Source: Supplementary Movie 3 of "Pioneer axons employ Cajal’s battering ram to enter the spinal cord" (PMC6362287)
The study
The authors use time-lapse imaging in living, anaesthetised zebrafish to ask how the first (pioneer) axons of dorsal root ganglion (DRG) neurons behave at the dorsal root entry zone (DREZ), the boundary between periphery and spinal cord, which is lined by radial glia.

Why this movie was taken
To view axonal actin and radial glia together in an animal carrying Tg(sox10:lifeact-gfp); Tg(gfap:nsfb-mcherry); no drug or lesion is mentioned. Left: Lifeact-GFP, marking F-actin in sox10-expressing cells, including the DRG neuron; the red circle marks the pioneer axon. Middle: mCherry in gfap-expressing radial glia of the spinal cord; the red circle marks a location whose description is cut off in the available text, probably the DREZ. Right: merge, Lifeact-GFP green and mCherry red. Spinning disk confocal, excerpt from a 24-h recording begun at 48 h post fertilization, one frame every 5 min; printed clock 0 to 595 min. No scale bar is visible.

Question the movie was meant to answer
How do actin in the pioneer axon and the radial glial signal behave over time around the DREZ, and is there any relation between them?

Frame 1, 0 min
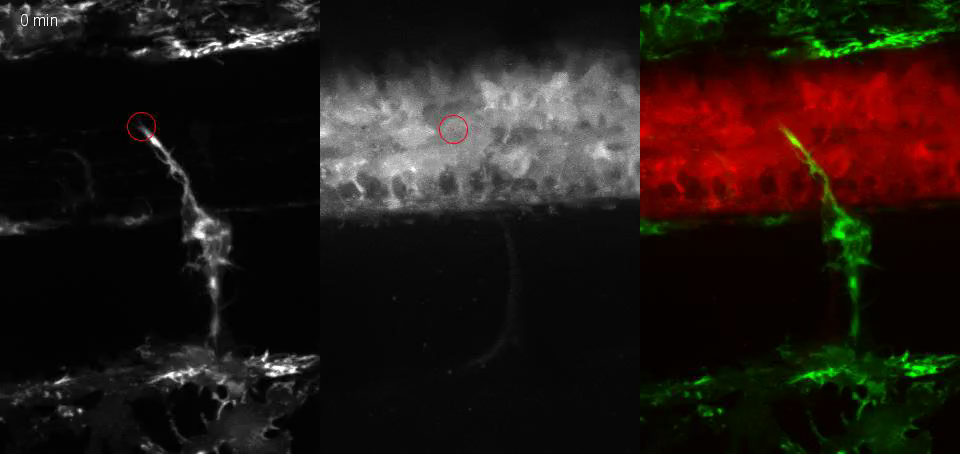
A sensory neuron in the dorsal root ganglion (DRG) is sending its pioneer axon up the side of the spinal cord toward the dorsal root entry zone. DRG neurons arise from neural crest and extend one process to the periphery and one centrally; the central pioneer has to cross a boundary formed by radial glia, whose endfeet cover the cord surface beneath the basal lamina. A growth cone moves by polymerizing actin at its front and coupling that actin to adhesions, and in other invasive cells dense, protrusive actin structures help breach basement membrane. Filming Lifeact-GFP with the glial mCherry asks whether axonal actin and the glial boundary change together.

At the start, the ganglion sits beside the ventral edge of the cord, its cells edged with F-actin and bearing short filopodia; nearby sox10-lineage glia may contribute to this signal. The axon already extends dorsally over the cord, and F-actin is concentrated in its last stretch, tapering to the circled tip, as expected of an active growth cone. Radial glia form a continuous sheet with no obvious gap at the circled site; the dark rounded profiles ventrally are probably unlabelled neurons. The overlap in the merge cannot show whether the axon lies on the cord or inside it.

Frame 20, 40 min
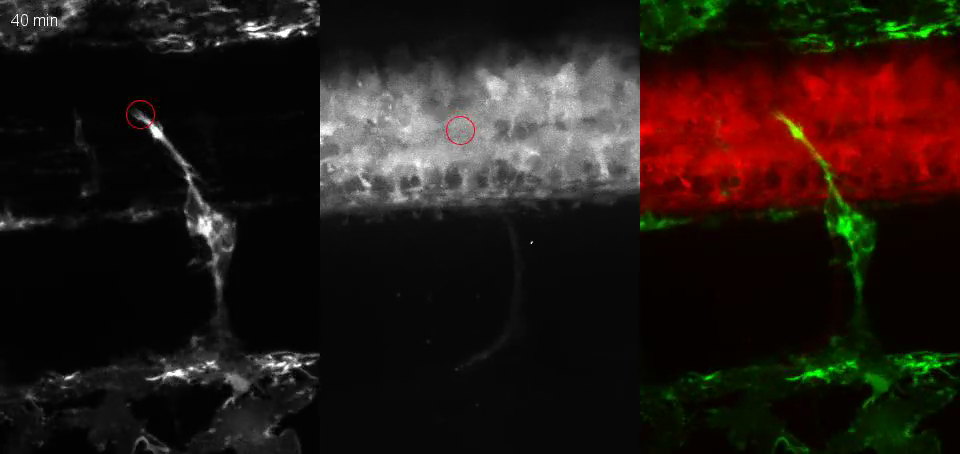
The pioneer axon is still advancing steadily: over 40 minutes its tip moves dorsally along the cord by about a sixth of the axon's length. Meanwhile its actin is reorganizing. F-actin that was spread along the last stretch gathers, from about 20-25 min, into a compact, bright swelling just behind the tip, with fine filopodia fanning out ahead. The wavy shaft also straightens, as expected if the growth cone has gripped its substrate and is pulling, although growth alone could contribute.

A growth cone that builds dense actin could be assembling an invasive, podosome-like structure, but an ordinary growth cone can look similar, and how long this focus lasts will help distinguish them. Because the tip keeps moving while the actin gathers, the focus begins to form before the axon stalls. The radial glia remain continuous around the axon end, with no gap or local loss of mCherry, so actin concentrates here without a detectable glial change. Entry into the cord is not shown.

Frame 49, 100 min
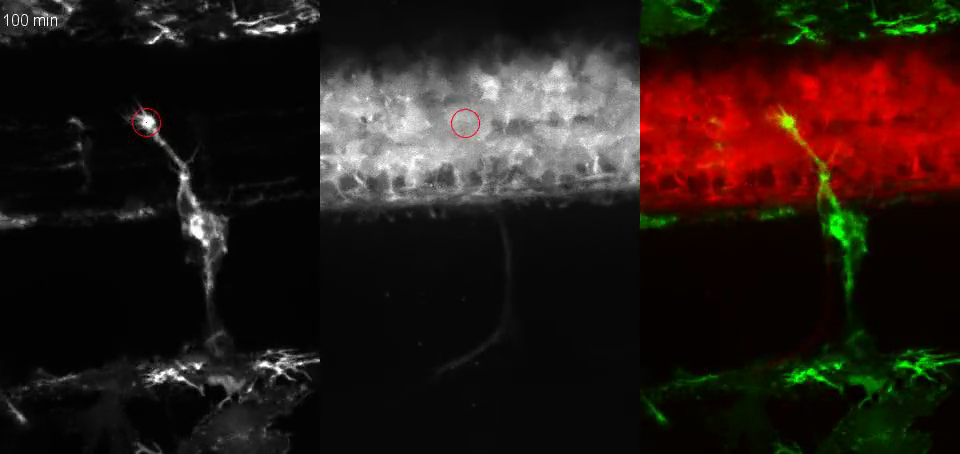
The pioneer axon's tip has now stopped advancing, while its actin catches up with it. The leading filopodia gain no lasting ground in this hour, but the F-actin swelling behind them moves forward by about a tenth of the axon's length, nearly all by 80 min, so the growth cone becomes shorter and denser. The fan of actin-rich filopodia is broadest around 80 min, and by 100 min the swelling is a compact, rounded knot. Filopodia still change shape around it, so the tip is stalled but active; actin polymerization is probably going into a local, anchored structure rather than forward extension. Fine side protrusions also appear from the shaft nearer the ganglion.

The focus has lasted over an hour, which makes a brief pause less likely and fits a stable invasive structure; in other work on developing DRG axons, actin concentrates last about 40 min (PMC6996490). Growth cones can also linger at choice points, however, and Lifeact alone does not report matrix degradation. The radial glial sheet stays continuous beneath or around the focus, with no local mCherry loss. A bright glial cell body lies dorsal to the knot but does not visibly reach it.

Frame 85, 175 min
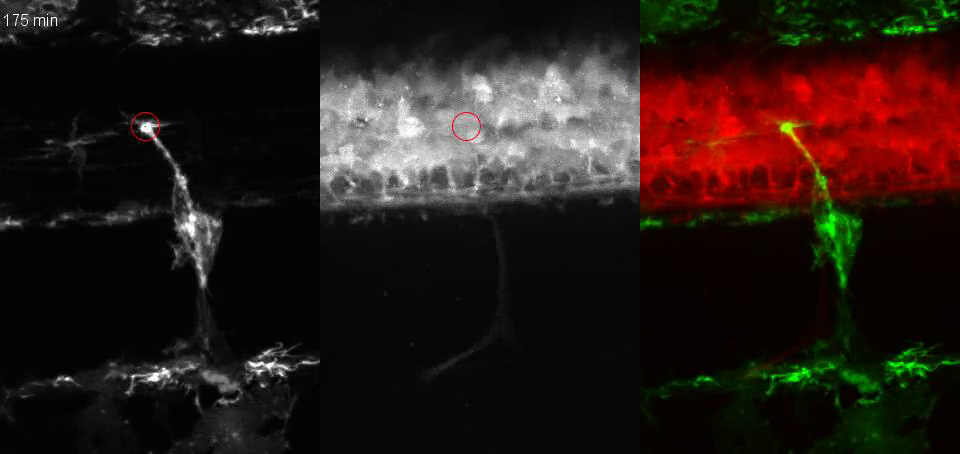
The pioneer axon stays stalled in the same region, but its tip changes how it explores. The compact F-actin knot is still there at 175 min, about two and a half hours after it formed, though after about 120 min it slips slightly back along its own shaft, toward the ganglion. Until about 135 min its filopodia mostly fan dorsally and ahead; by 150-175 min the clearest ones lie along the cord's long axis, to both sides of the knot. In other work, DRG central axons branch rostrally and caudally once inside the cord, so this turn could be an early sign of entry, or filopodia probing longitudinal tracts from outside. Meanwhile the shaft's side protrusions shorten and the ganglion puts out ruffled ones.

A neighbouring sox10-lineage cell, possibly an oligodendrocyte progenitor, lengthens a process toward the knot from about 150 min, and a faint strand spans the gap by 160-175 min. It is brightest on the neighbour's side, so it is probably that cell's process. In other work, oligodendrocyte progenitors contact the entry zone hours after axon entry (PMC9207214), but this contact alone cannot date entry.

Radial glia show no gap at the tip. The mCherry just ventral to the knot, beside the shaft, begins to brighten from about 125 min. This is a local glial change next to the actin focus, though its cause is not shown.

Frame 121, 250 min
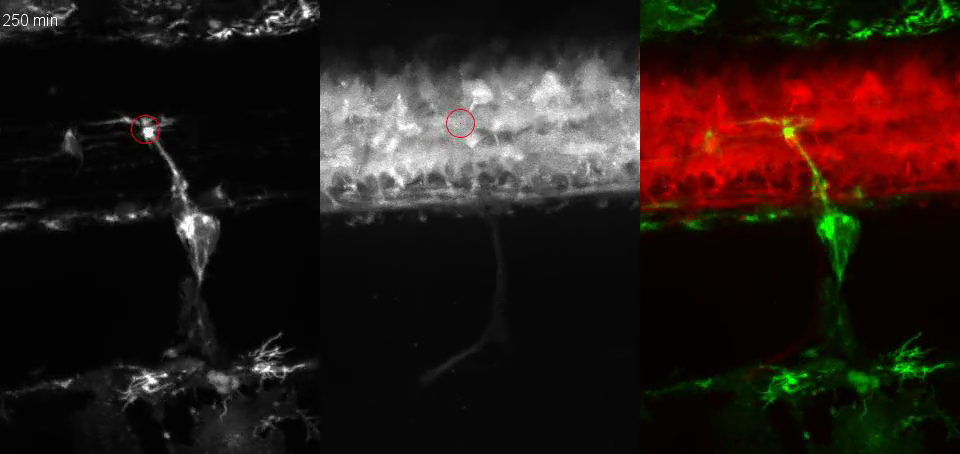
The pioneer axon remodels its actin focus without advancing, and begins to favour growth along the cord. Around 185 min the knot splits into two foci; by 200 min it is dim and spread lengthwise, then a compact knot re-forms by 220-240 min. It re-forms closer to the ganglion: by 250 min the knot sits about a sixth of the axon's length behind its most dorsal position, while the longitudinal processes leave the axon dorsal to it. My earlier "sustained" structure is therefore better read as a site where actin is repeatedly disassembled and rebuilt, which fits either renewed invasive attempts or growth-cone turnover, with the knot perhaps under tension from the shaft.

By 250 min a longer process runs from the axon toward the neighbouring sox10-lineage cell, with a shorter one opposite. It is brightest near the axon, so it is probably axonal and may be an early longitudinal branch, strengthening the case for entry without proving it. It is separate from the earlier, more ventral strand, which breaks at 190 min as the neighbour pulls back, spans the gap again at 205-225 min and then fades. The neighbour loses most of its radiating processes, and the ganglion's ruffles also withdraw, leaving it smooth and teardrop-shaped.

Radial glia do change locally. The bright patch just ventral to the knot persists throughout, and the bright glial cell dorsal to it has extended a bead-tipped process toward the axon, clear by 240 min. Both sit beside the actin focus, but timing alone does not show that the axon caused them.

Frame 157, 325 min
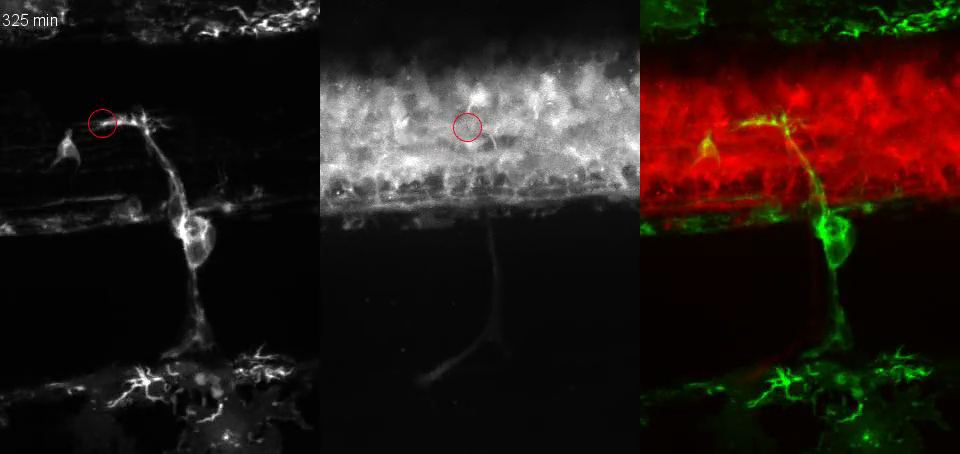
The pioneer axon turns its growth away from the stalled site and into a branch along the cord. By 260 min the compact F-actin knot has dispersed, and by 275-285 min the brightest actin sits in the process pointing toward the neighbouring sox10-lineage cell, with a smaller spot left at the top of the shaft. That process thickens but hardly outgrows the thin strand already seen at 250 min, so the axon is probably consolidating an exploratory process. The opposite process reaches its longest around 290 min and then shortens by about half, so no equally robust second branch forms. Actin loss at the focus followed by longitudinal growth is what successful entry would look like, though depth is still not resolved.

Radial glia show no gap. The dorsal glial cell keeps its process directed at the top of the junction, and the bright glial patch just ventral to it also persists, so the glial change outlasts the actin knot. Another curved glial process beside the turn was already there at the start and is therefore not a response to the axon.

In the ganglion, rounded cell outlines edged with cortical actin emerge, and the broad, faint material ventral to it narrows to a slender strand with a splayed end, possibly a peripheral axon with associated glia.

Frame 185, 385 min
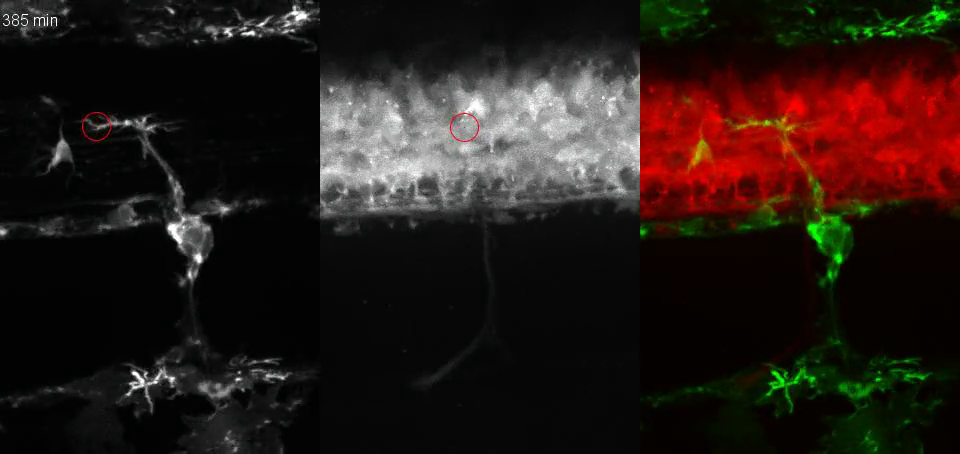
The pioneer axon settles into a T-shape, keeping its branch along the cord rather than rebuilding the stalled actin knot. A bright F-actin spot appears partway along the branch by 345 min, then the actin spreads out and the branch thins. Its tip fluctuates and gains little net length. Fine filopodia on the opposite side look somewhat longer by 385 min, hinting at a second longitudinal branch, and the junction remains spiky. A persistent branch favours entry, but probing along the cord surface is still possible.

Radial glia show no gap at the turn, but their local pattern changes. The bright patch just ventral to the junction fades back toward the cord's average, while the dorsal glial cell loses its slender process and its cupped base comes to lie against the top of the junction by 365-385 min. Most of the dorsal glia shift in the same direction relative to the axon, so tissue movement may account for much of this approach, and contact in depth is not resolved.

In the ganglion, the ventral rounded outline narrows from about 345 min into a knobbly, actin-rich tail, leaving a more compact cluster. A cell may be contracting or changing shape there; death or departure is not shown. The neighbouring sox10-lineage cell extends a dorsal process with a splayed end, consistent with a surveying oligodendrocyte progenitor.

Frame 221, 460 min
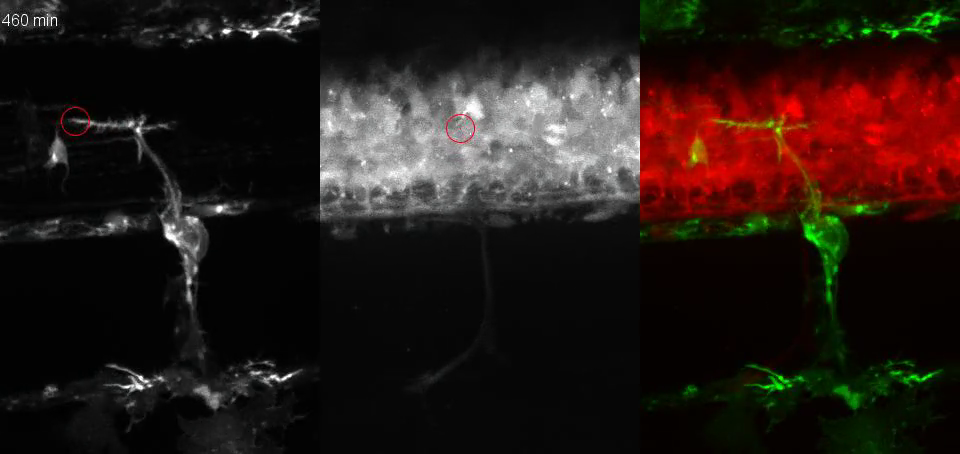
The pioneer axon rebuilds dense actin at its turn while lengthening its branch along the cord. From about 395 to 455 min one or two rounded F-actin foci sit at the junction, each changing from frame to frame and together about half the size of the first knot. This is as long as actin concentrates last in other work on developing DRG axons, about 40 min (PMC6996490), so dense actin here is not restricted to the stalled growth cone; it may mark a branch point or another invasive attempt. The branch gains roughly a third in length, mostly before 410 min and again after 445 min, with a near-pause between. By 460 min it is straight and fringed with short filopodia, while the opposite arm is a thinner, distinct strand that has not lengthened. Two opposed arms fit rostral and caudal branching inside the cord, though depth is still unresolved.

A thin strand also grows from the shaft just below the turn from about 400 min, running parallel to the branch and reaching toward the neighbouring sox10-lineage cell by 445-460 min. It is strongest near the shaft at first, so it is probably a collateral.

Radial glia remain continuous at the turn. Away from it, one becomes bright and rounded by 430 min, then is crossed by a dark band from 440 min; it is probably a dividing progenitor, with condensed chromosomes excluding mCherry, and nothing links it to the axon.

Below the ganglion, the knobbly tail draws out into parallel actin-rich strands and the faint material around it broadens. This favours remodelling along the peripheral axon, perhaps with glia, over the simple contraction I suggested.

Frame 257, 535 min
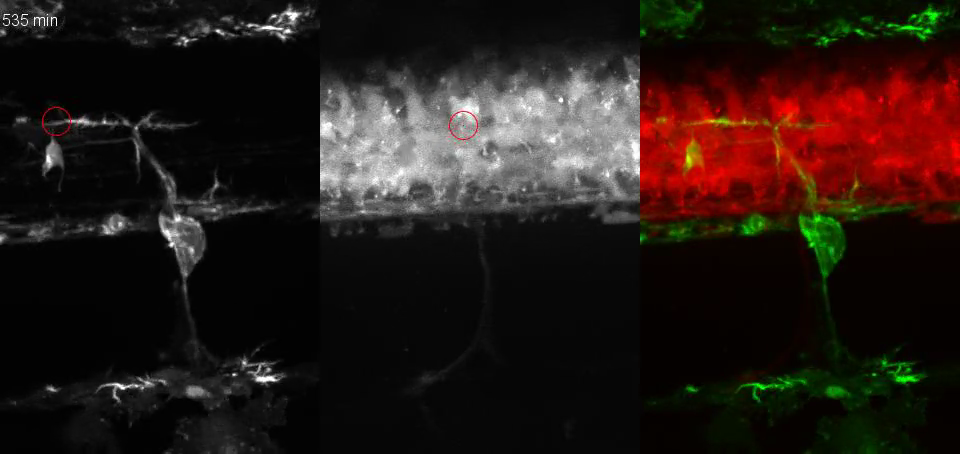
The pioneer axon now extends along the cord in both directions, the clearest sign so far that it has formed two central branches. The formerly static arm lengthens by more than half, slightly around 485-490 min and mostly by 530-535 min, and becomes forked near the turn. The main branch gains roughly a fifth, with most of it after 500 min, so the two tips advance in bouts. The actin foci at the junction shrink to a small spot by 460-500 min and are gone by about 520 min, so both arms lengthen as that actin disperses. Together this makes entry the likeliest reading, with depth still unresolved. The thin strand parallel to the main branch persists and still joins the shaft just below the turn, which favours a collateral over a process of the neighbouring sox10-lineage cell.

Radial glia stay continuous at the turn. The probable dividing cell does not resolve into two daughters: it shrinks after about 475 min into an irregular bright clump and then a small remnant, so a dying cell is now as likely as a division, or the daughters may have left the focus.

The actin-rich beads below the ganglion disappear and its tail thins into a slender strand, probably the peripheral axon with less surrounding glial material. At the ventral cord, a branched process grows dorsally, perhaps from an oligodendrocyte progenitor.

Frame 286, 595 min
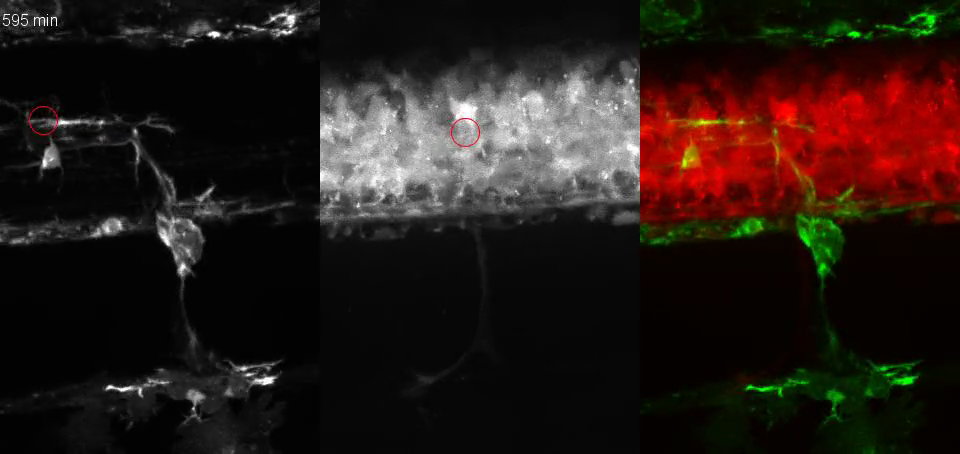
The pioneer axon keeps extending its main branch but withdraws the opposite arm, so only one of the two central branches is steadily growing. The main tip advances little until about 560 min, and the branch gains roughly a sixth of its length overall, mostly after that. The other arm holds its length until about 570 min, then loses around a third and ends in a splayed, curved tip. My earlier note on two formed branches overstated the stability of that arm. A small F-actin spot flares at the top of the shaft from about 540 to 570 min and fades without becoming a lasting knot. The thin parallel strand still joins the shaft just below the turn, favouring a collateral.

Radial glia show no gap. The bright glial cell just dorsal to the turn stays bright, without a detectable further rise in this hour, and remains against the junction. Focus, tissue shift or contact with the axon could explain its position there. Overall, actin builds and disperses more than once around the turn, and the glia beside it change, but at this resolution neither can be shown to drive the other; entry remains inferred.

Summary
A DRG pioneer axon must cross from the periphery through the radial glial boundary. Its growth cone assembles actin for adhesion and protrusion, and in other invasive cells dense actin helps breach matrix. Here the axon reached the cord with actin along its last stretch (0 min), advanced steadily to about 40 min, and gathered F-actin into a compact focus from 20-25 min. Its tip then stalled for hours with active filopodia (100 min). After about 120 min the focus slipped back along the shaft by about a sixth of the axon's length; it split and spread between about 185 and 200 min, re-formed by 220-240 min, and dispersed by 260 min. Actin then filled a branch along the cord (325 min), which lengthened in bouts after 385 min (460 and 595 min). Smaller actin foci returned at the turn between about 395 and 455 min. An opposite arm grew by 535 min, then partly retracted after 570 min. Stall, actin assembly, dispersal and longitudinal growth fit successful entry, although depth was never resolved. The ganglion meanwhile became more compact, and radial glia remained a continuous sheet.

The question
The movie answers this partly. Axonal actin is clear: focused at the stalled tip, cleared as the longitudinal branch formed, and rebuilt more weakly at the turn. Radial glia show no gap or mCherry loss at the site while the focus is present, but they do change beside it. A patch just ventral to the focus brightened from about 125 min, stayed bright to about 325 min and faded by 400 min; few other places in the cord rose and fell like this. A bright glial cell dorsal to the focus, present from the start, sent a process toward the axon by 240 min, and its base lay against the turn from about 365 min.

So glial rearrangement accompanies the later life of the actin focus and outlasts it. It does not precede the focus, and one axon cannot show whether the two are linked. Much of the dorsal cell's approach is shared by the glia around it, which shift together relative to the axon. Brief or submicron openings could be missed.

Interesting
First, the glial changes beside the focus could be a response to the axon, or cells changing shape or depth on their own. Confidence that they happened is moderate; that the axon caused them, low. Membrane-labelled single glia and calcium imaging, with comparisons at segments lacking a pioneer axon, would test it.

Second, a faint strand twice linked the axon to a neighbouring sox10-lineage cell while the focus was present (160-180 and 205-225 min). In other work, oligodendrocyte progenitors contact the entry zone about four hours after axon entry (PMC9207214). Contact this early could mean that the axon entered early, or that this cell was surveying on its own. Confidence is low; labelling the progenitor separately and imaging axon depth would decide.

Third, dense actin formed in at least three episodes: about 20-190, 210-255 and 395-455 min, the first much longer than the roughly 40 min reported for developing DRG axons (PMC6996490). In a companion recording another DRG axon also held a knot for hours before turning along the cord. In one with a lesioned entry zone the axon turned without a comparable knot, as if the knot is needed only when the boundary is intact. The episodes are clear in this axon; their meaning is uncertain. Imaging podosome components, a laminin reporter and axial depth together, then disrupting actin or metalloproteases acutely, would distinguish invasion from growth-cone turnover.

